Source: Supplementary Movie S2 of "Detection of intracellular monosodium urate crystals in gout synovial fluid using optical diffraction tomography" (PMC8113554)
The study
The authors use ODT, a label-free method that maps refractive index (RI) in 3D, to image monosodium urate (MSU) crystals, the crystals that cause gout, on their own, with cultured macrophages and in patients' synovial fluid.

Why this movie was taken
It is the live time-lapse of human THP-1 monocytic cells, differentiated into macrophages with PMA and given synthetic MSU crystals (10 µg/mL) at 37 °C. There is no dye or fluorescent marker; the colours are assigned by RI. Purple marks RI ≥ 1.385, the range assigned to MSU crystals; the meaning of the orange-brown and pale cyan is not stated separately. Single panel: a 3D rendering in a gridded box with X and Y axes (numbers printed, unit not printed, probably µm). The viewing angle differs between the first and last frames, so turning of the whole box is not cell movement. The printed counter runs over 60 time points, from 0 to 2 h 20 min 41 s, about 2.4 min apart on average.

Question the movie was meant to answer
How do macrophages and MSU crystals behave relative to each other over about two hours, and does the shape or position of either change?

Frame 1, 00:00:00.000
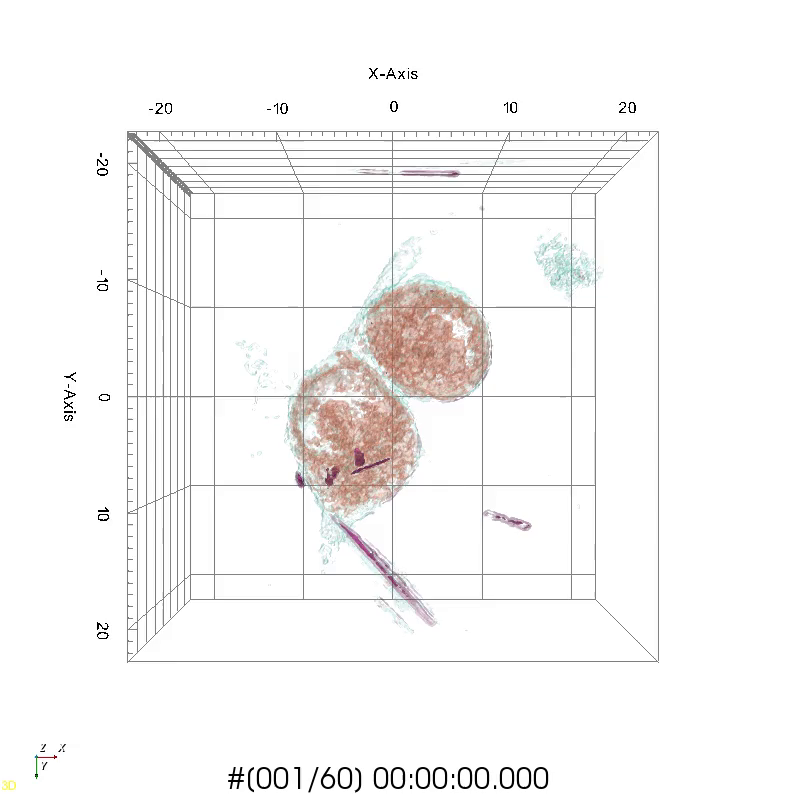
Two THP-1 macrophages sit pressed together, and one is already engaged with monosodium urate (MSU) crystals while its neighbour carries none that are obvious. Contrast here is refractive index, which in cells follows mostly protein and other dry mass, so the macrophages show as dense rounded bodies with paler gaps (possibly vacuoles or other dilute compartments) and thin, low-index fringes that are probably membrane ruffles or spread edges. Crystalline urate is denser still and stands out by its index alone.

In other work, macrophages bind MSU at the membrane and extend actin-driven protrusions to engulf it; crystals that damage the phagosome can trigger the NLRP3 inflammasome and IL-1β release, which drives gout inflammation. None of that signalling is visible here. The movie asks whether cells and crystals move or change shape as they interact.

At the start, three small crystals, one a thin rod, overlap the engaged cell and another lies at its edge. Viewed from above, they could be inside it or resting on its surface. A needle about as long as the cell is wide meets its margin by one tip, too long to be enclosed easily without the cell stretching or the needle being broken. Other crystals lie free, out of contact, and offer a comparison for drift.

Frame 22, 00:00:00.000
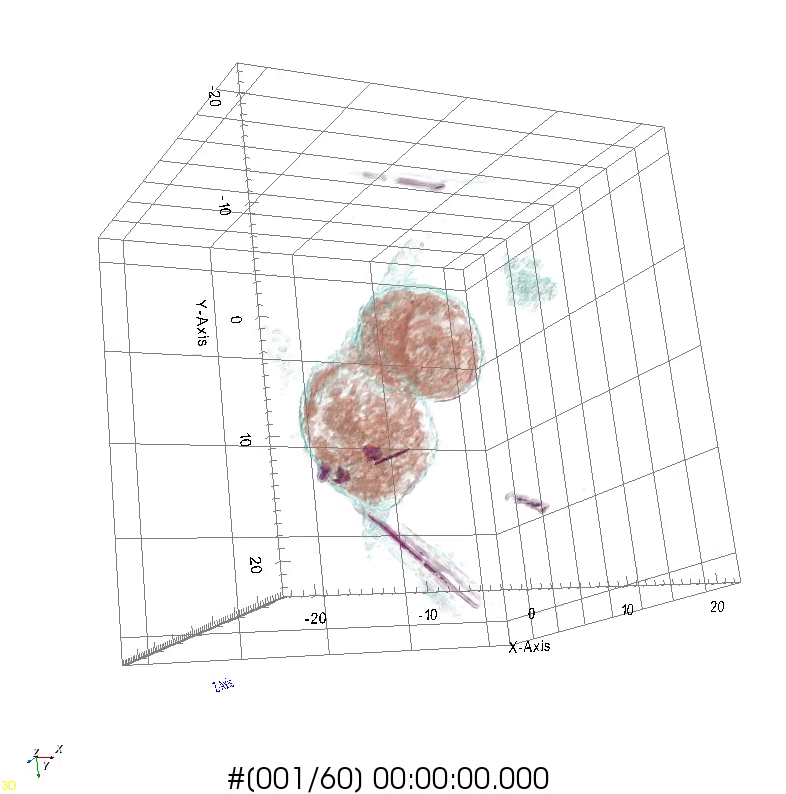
No biological time has passed: the clock is still at zero and the whole volume has only been turned, so neither the macrophages nor the crystals have moved. The tilt does add depth. Both macrophages keep a rounded outline from this angle, so they are thick bodies rather than thinly spread sheets.

In the engaged cell, the rod and the two small crystals over its body stay within the outline and shift only slightly against it. Crystals resting on top should slide further, so at least some have probably been engulfed already, although ODT's poorer resolution in depth leaves surface attachment possible. The rod and its neighbour shift against each other, so they probably lie at different depths. The crystal earlier placed at the cell's edge now overlaps the outline, consistent with attachment to the surface or a position just beneath it.

The long needle's tip stays beside the low-index fringe, which supports real contact or near-contact; its shaft remains outside.

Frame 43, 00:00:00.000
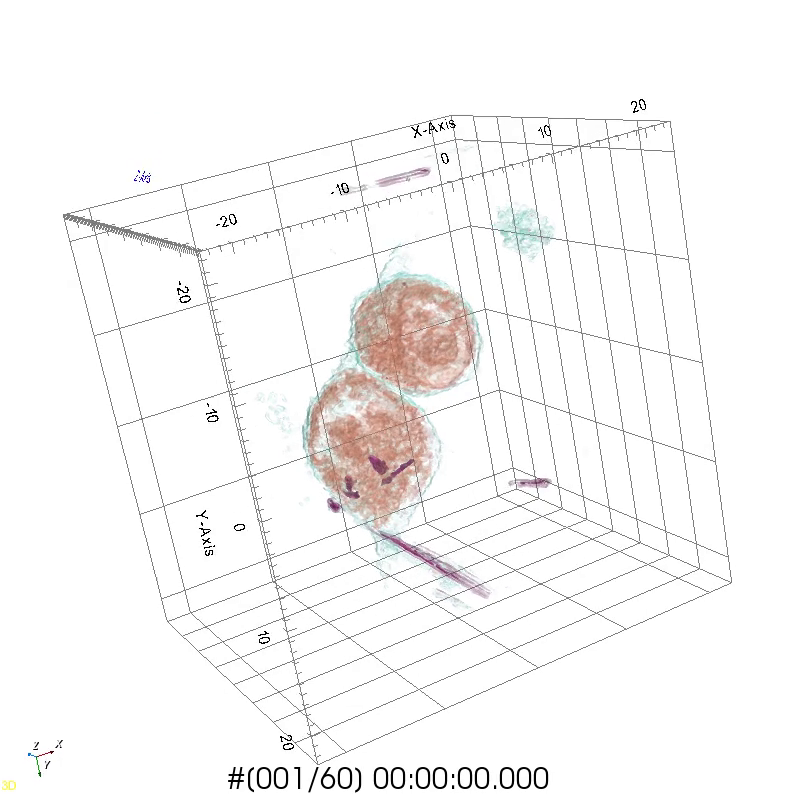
Still no biological time has passed, so this further turn of the volume shows anatomy rather than behaviour. In the engaged macrophage, the rod and the compact crystal beside it stay over the dense body from this angle too, which strengthens the case that they have been engulfed, though it doesn't prove it. The crystal at the cell's edge now stands at or just beyond the margin, apart from its inner neighbour. My earlier option of a position just beneath the surface therefore looks less likely, and it is probably bound outside or only partly wrapped.

The long needle still meets the low-index fringe by its tip, supporting true contact, with nearly all of its shaft outside. The crystal-free macrophage now reveals a rounded compartment with a dense centre, possibly its nucleus and a nucleolus, although a vacuole with contents could look similar. The two macrophages keep separate outlines where they touch.

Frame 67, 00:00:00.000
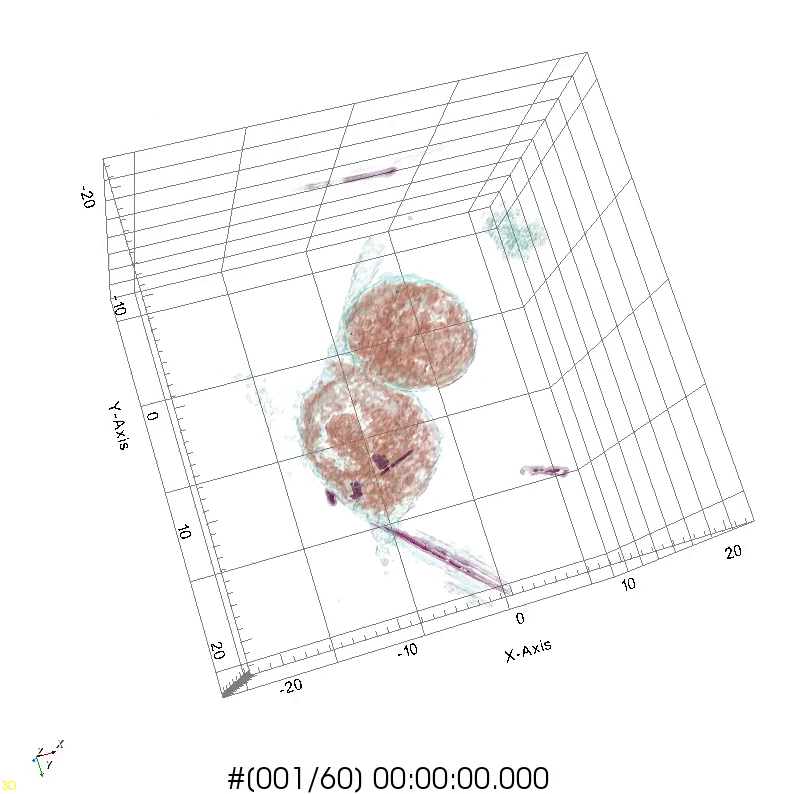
Cells and crystals are still at time zero, so this turn again adds anatomy, not behaviour. The engaged macrophage now shows a pale crescent partly surrounding a rounded dense body, on the side away from most of its crystals. This could be dilute nucleoplasm around a large nucleolus, which would put the crystals in cytoplasm beside the nucleus, but a vacuole or a fold of cytoplasm could look the same. The comparable compartment in the crystal-free cell is hidden from this side, so it probably lies toward the opposite face.

The rod and its compact neighbour stay over the dense body, still favouring uptake. The edge crystal sits just outside it, against the low-index rim, which fits surface binding or partial wrapping. The thin fringe now appears as a sheet along the crystal-free cell's flank and across the junction, probably a ruffle or lamella, though which cell made it is unclear. The long needle still meets the engaged cell only by its tip.

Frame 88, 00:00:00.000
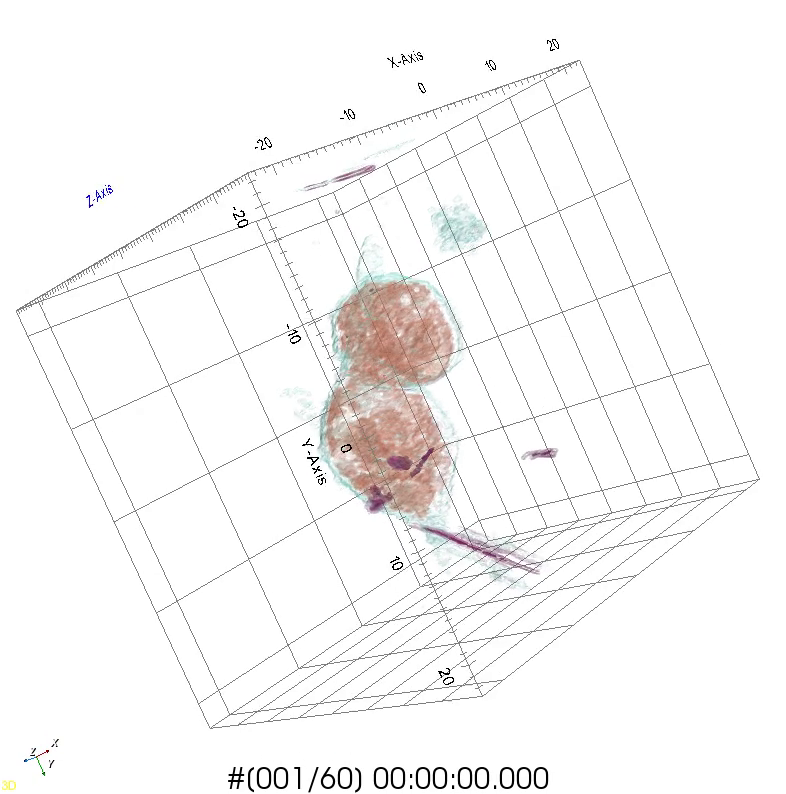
No biological time has passed, so the engaged macrophage has neither moved nor taken up more crystal; this steeper tilt mainly re-sorts which crystals are inside. The crystal at its edge and the inner neighbour now overlap at the margin. They lie at different depths, and the inner one is probably near the surface, either bound to the membrane or just beneath it. That weakens my earlier inclination to count it among the engulfed crystals.

The rod and compact crystal, close together before, now show a clear gap, so they are probably separate particles at different depths. Both stay within the dense outline, still favouring uptake, although the rod now lies nearer the far margin and could be close to the surface.

From this side, the engaged cell's body tapers toward the long needle, with low-index material bridging to its tip. This could be a protrusion gripping the crystal, but a halo around the needle could contribute. The pale crescent is less distinct, leaving its identity as nucleus or vacuole unresolved.

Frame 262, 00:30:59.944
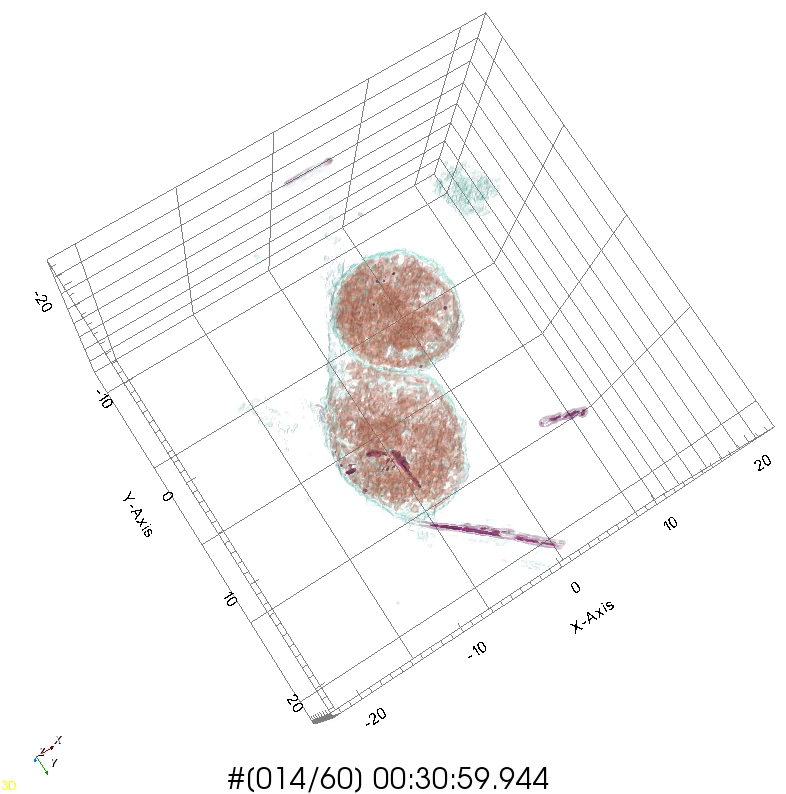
The engaged macrophage is now actively handling its crystals. Over 31 minutes the small crystals tumble and rearrange within its outline, while the free crystal nearby and the long needle hold their places. That rules out drift and suggests forces from the cell, probably motor-driven phagosome transport or cytoplasmic and cortical flow. Crystal material still at its margin around 12 minutes lies within the outline by about 19, consistent with completed uptake, although passage over the surface could look the same. Changing crystal outlines probably reflect rotation and the index threshold rather than dissolution.

The needle is neither drawn in nor visibly shortened. The cell kept contact or near-contact with its tip and put out thin, short-lived processes there, probably probing a particle too long to enclose.

The neighbour, which I called crystal-free, contains shifting specks above the crystal threshold. They could be tiny urate fragments, but lipid droplets can also be this dense, so index alone cannot tell.

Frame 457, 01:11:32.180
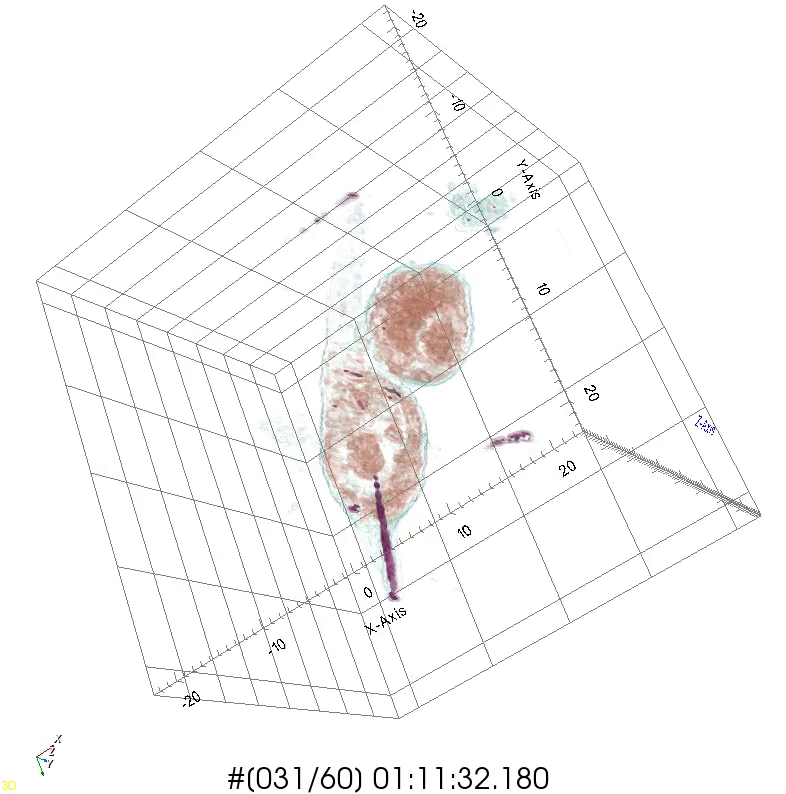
The engaged macrophage turns from a rounded body into a spread, polarised cell and gets a much deeper hold on the needle. From about 43 minutes it extends a low-index sheet along its neighbour's flank and a tapered process to the needle's tip, probably by actin-driven protrusion and adhesion. By 52 minutes the near end has swung about 4 µm with the cell while the far end stays put, so the cell is probably pulling.

Then, in the single step to 1 h 11 min and before the view turns, the needle rotates by about 50 degrees. Its far end sweeps roughly 12 µm and its inner part comes to overlap the cell body. The whole field also shifts in depth at this step, and another live recording in the study jumps at the same time point. Acquisition was therefore probably interrupted: the gap may be longer than the clock says, and handling or flow could have turned the needle.

The engaged cell was already losing dense signal before the step, consistent with thinning, although refocusing probably sharpens its pale gaps now. Its small crystals lie mostly near the junction after the same step, so transport alone need not explain that. The neighbour stays round; its crescent and dense centre have shown since about 33 minutes.

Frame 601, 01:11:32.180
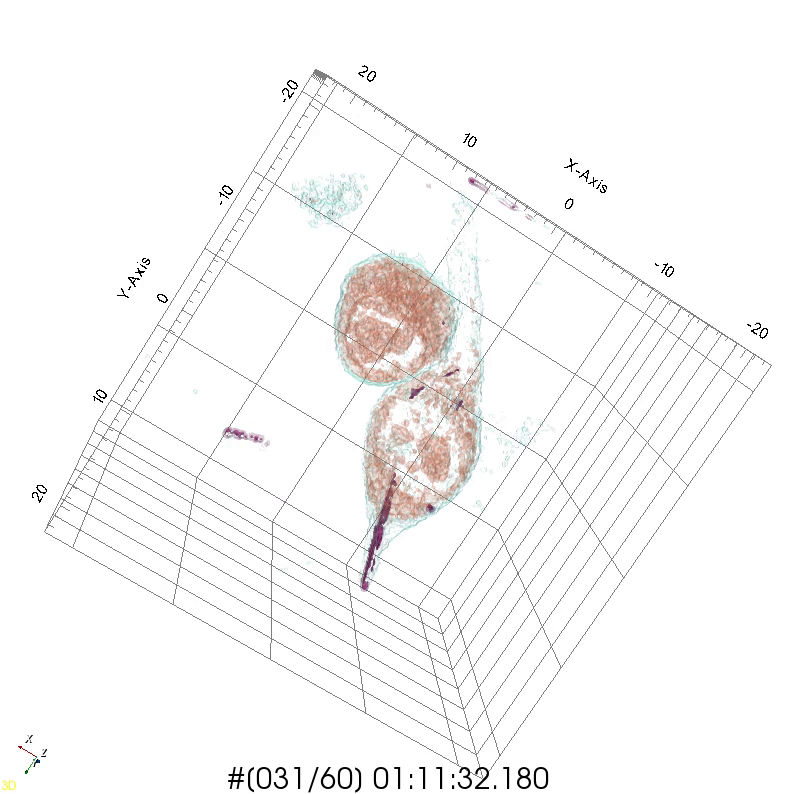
No biological time has passed, but seeing the engaged macrophage from opposite faces clarifies how it holds the needle. The inner part of the needle overlaps the cell body from both faces, while edge-on it runs along one face of the cell rather than through its middle. The tapered low-index process flanks the shaft almost to its far end, so the cell has probably spread along the crystal or partly wrapped it; full enclosure remains unproven.

Edge-on, the engaged cell is clearly thinner than its neighbour, supporting flattening. Its pale region now surrounds two dense bodies, which fits a nucleus with nucleoli and weakens the vacuolation reading, though vacuoles remain possible. The junction crystals lie at different depths, so they are probably separate particles. The sheet passing the neighbour reaches toward another crystal at the volume's edge, but contact is uncertain.

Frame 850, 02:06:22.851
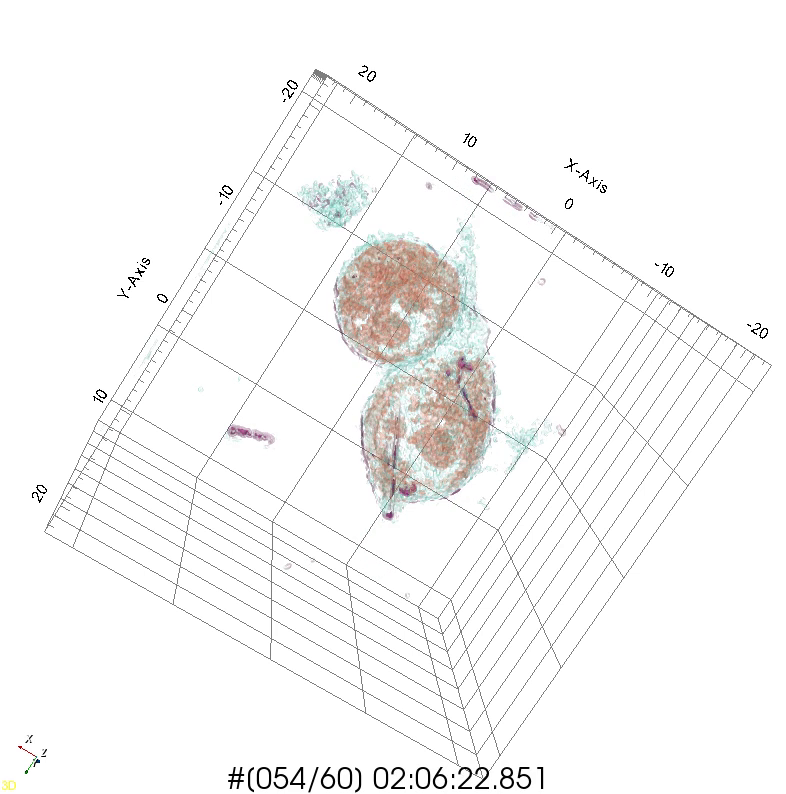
The engaged macrophage pulls the long needle in, and does so abruptly. Within one 2.4-minute step, by 1 h 14 min, the needle slides about 5 µm along its own axis into the outline, without turning, while the free crystal and the view stay fixed. Drift or refocusing therefore cannot explain this move. The inner end comes to lie alongside the pale nuclear region, the tapered process shortens, and the cell rounds up around the shaft, which fits a membrane cup advancing while actomyosin hauls the crystal; neither is imaged directly.

After that stroke the needle is held rather than steadily drawn in. For the next 50 minutes its outer end only wanders by about 2 µm, slipping outward around 1 h 50 min and moving in again by about 2 h, while the shaft turns slightly. The outer tip still protrudes in a small cone of low-index membrane, so sealing is unproven.

My first note made enclosure sound unlikely; nearly the whole needle now lies within the outline. Its length shows no clear loss. Its thinness now is probably reconstruction quality, since dense rims appear on both cells too, rather than dissolution. Small crystals keep rearranging near the junction. The neighbour remains round, without clear uptake.

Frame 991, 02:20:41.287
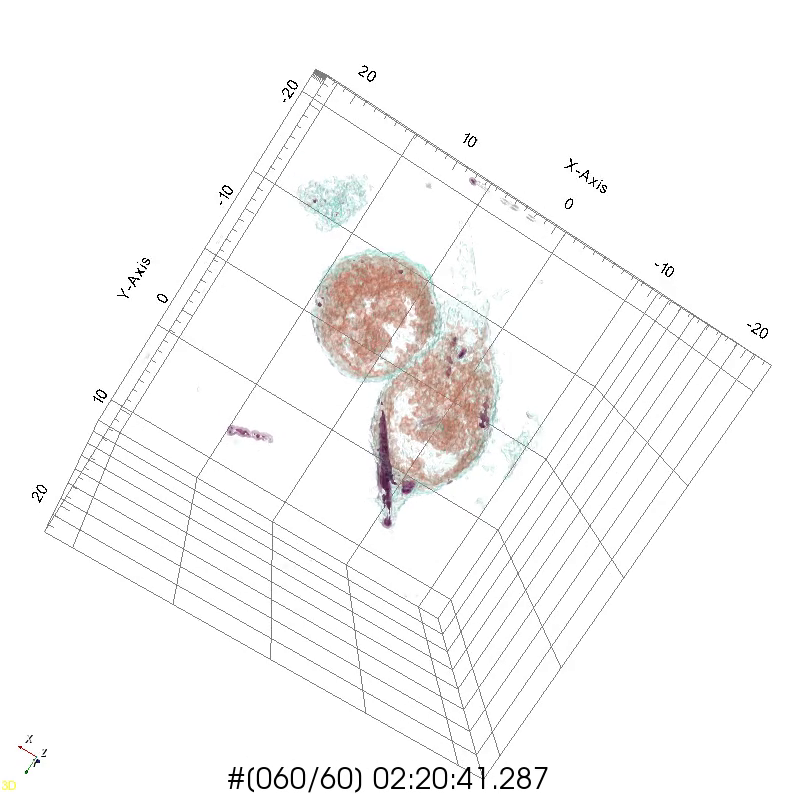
The engaged macrophage now loosens its cover over the needle instead of completing enclosure. At 2 h 06 min cytoplasm lay on both sides of the shaft; by about 2 h 16 to 2 h 18 min the dense body has drawn off one side, leaving the needle along the cell's margin with only a thin low-index rim outside it. The inner end reaches the junction with the neighbour in this view, then the needle slips outward about 2 µm by the last time point. The free crystal keeps its place throughout, so cell movement, perhaps through cortical tension and changing adhesion, is likelier than drift.

The tip ends in a low-index sleeve. This fits peripheral engulfment or tight wrapping and tempers my picture of a nearly completed cup. The needle again looks solid and shows no clear loss of length, supporting reconstruction quality as the cause of its earlier thinness.

The neighbour shifts about 1 to 2 µm along the engaged cell and stays round. The sheet along its flank has thinned to flecks, probably retracting, though other faint objects also dimmed. A rod, possibly the one near the junction earlier, lies by the opposite margin, so small crystals remain mobile. The engaged cell keeps its outline, with no visible rupture.

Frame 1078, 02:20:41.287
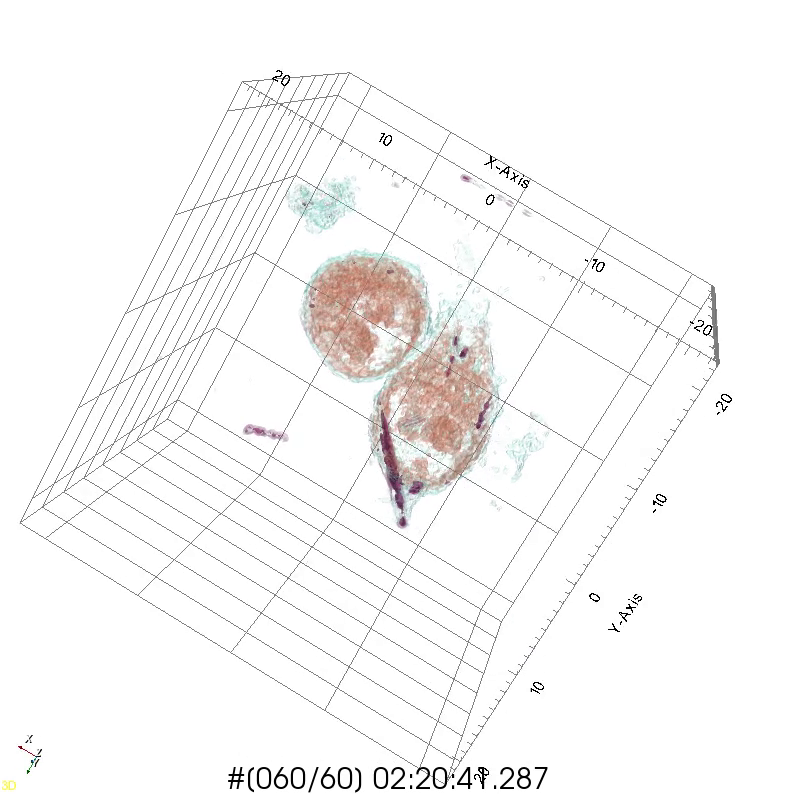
No biological time has passed. Turning the final volume shows where the engaged macrophage holds its crystals, without any new movement. Edge-on, the long needle runs along one face of the cell beside the pale nuclear region, not through its dense centre. This supports peripheral wrapping, with the tip in its low-index sleeve. The needle looks broader from the side, but ODT's depth blur could exaggerate that. The compact crystal by its outer half overlaps the shaft in some side views, so both may share one membrane pocket.

The crystals near the junction fall outside the dense body from some angles, within a low-index fringe that continues from the engaged cell. They probably lie in thin cytoplasm or on its surface, so their earlier rearrangement need not have been transport inside phagosomes. The rod at the opposite margin resolves into two slender pieces, possibly separate crystals. The neighbour still shows no clear uptake, and both cells keep intact outlines.

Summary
Macrophages bind large particles through their membrane, then pull or wrap them using actin and adhesion. Here one of two touching THP-1 macrophages engages MSU crystals. At 0 min it carries small crystals and meets a long needle by one tip. By 31 min the small crystals have rearranged, and one has probably been taken up, while the needle holds its place. By about 52 min the cell has spread and swung the needle's near end by about 4 µm. At the next recorded point after 1 h 9 min the needle has rotated by about 50 degrees onto the cell, but the whole field shifts in depth at that step, so acquisition was probably interrupted. One time point later, by 1 h 14 min, the needle slides about 5 µm into the outline with the field fixed. It is then held beside a pale region, probably the nucleus, wandering by about 2 µm. By 2 h 18 min the dense body has drawn off one side, leaving the needle at the margin, its tip in a low-index sleeve. The neighbour stays round and shows no clear uptake. Neither cell visibly ruptures. Actin and inflammasome activity were not imaged.

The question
The movie answers this partly. It is clear on position: the engaged macrophage reorganises small crystals (counter 001 to 014) and draws in the needle in a fast slide (counter 031 to 032) while a free crystal stays put, which argues against drift. The larger turn just before (counter 030 to 031) is less clear, because the jump in focus leaves its true duration and cause open; handling or flow could have contributed. It is also clear that this cell spreads, then rounds again, whereas its neighbour stays round. Complete engulfment is not shown, because depth blur cannot separate an internal needle from one tightly wrapped at the flank (counter 060). The needle shows no obvious breakage or dissolution, but changing views and its patchy appearance at counter 054 leave small changes in length or thickness undecided. This is also only one cell pair.

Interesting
1. The needle moves in with one fast stroke, stalls, and ends at the cell's flank with its tip in a sleeve. This could be frustrated phagocytosis, with a cup that never seals. I am fairly sure of the stroke and stall, less of the open cup. A membrane dye with a membrane-impermeant quencher, plus F-actin imaging at intervals of seconds, would test it.

2. The neighbour touches the engaged cell yet takes up no obvious crystal. It may differ in differentiation or receptors, or simply lack crystal contact. I am fairly sure of the difference, unsure of the cause. Presenting single crystals to many cells, then staining differentiation markers, would separate these options.

3. The pale region around dense bodies becomes more prominent in the engaged cell, and its counterpart in the neighbour shifts in view. Flattening or rotation of nuclei seems likeliest, with refocusing at counter 031 adding sharpness, but vacuole swelling remains possible. My confidence is low to moderate. A live DNA dye and a fluid-phase endocytic tracer, with and without crystals, would decide.

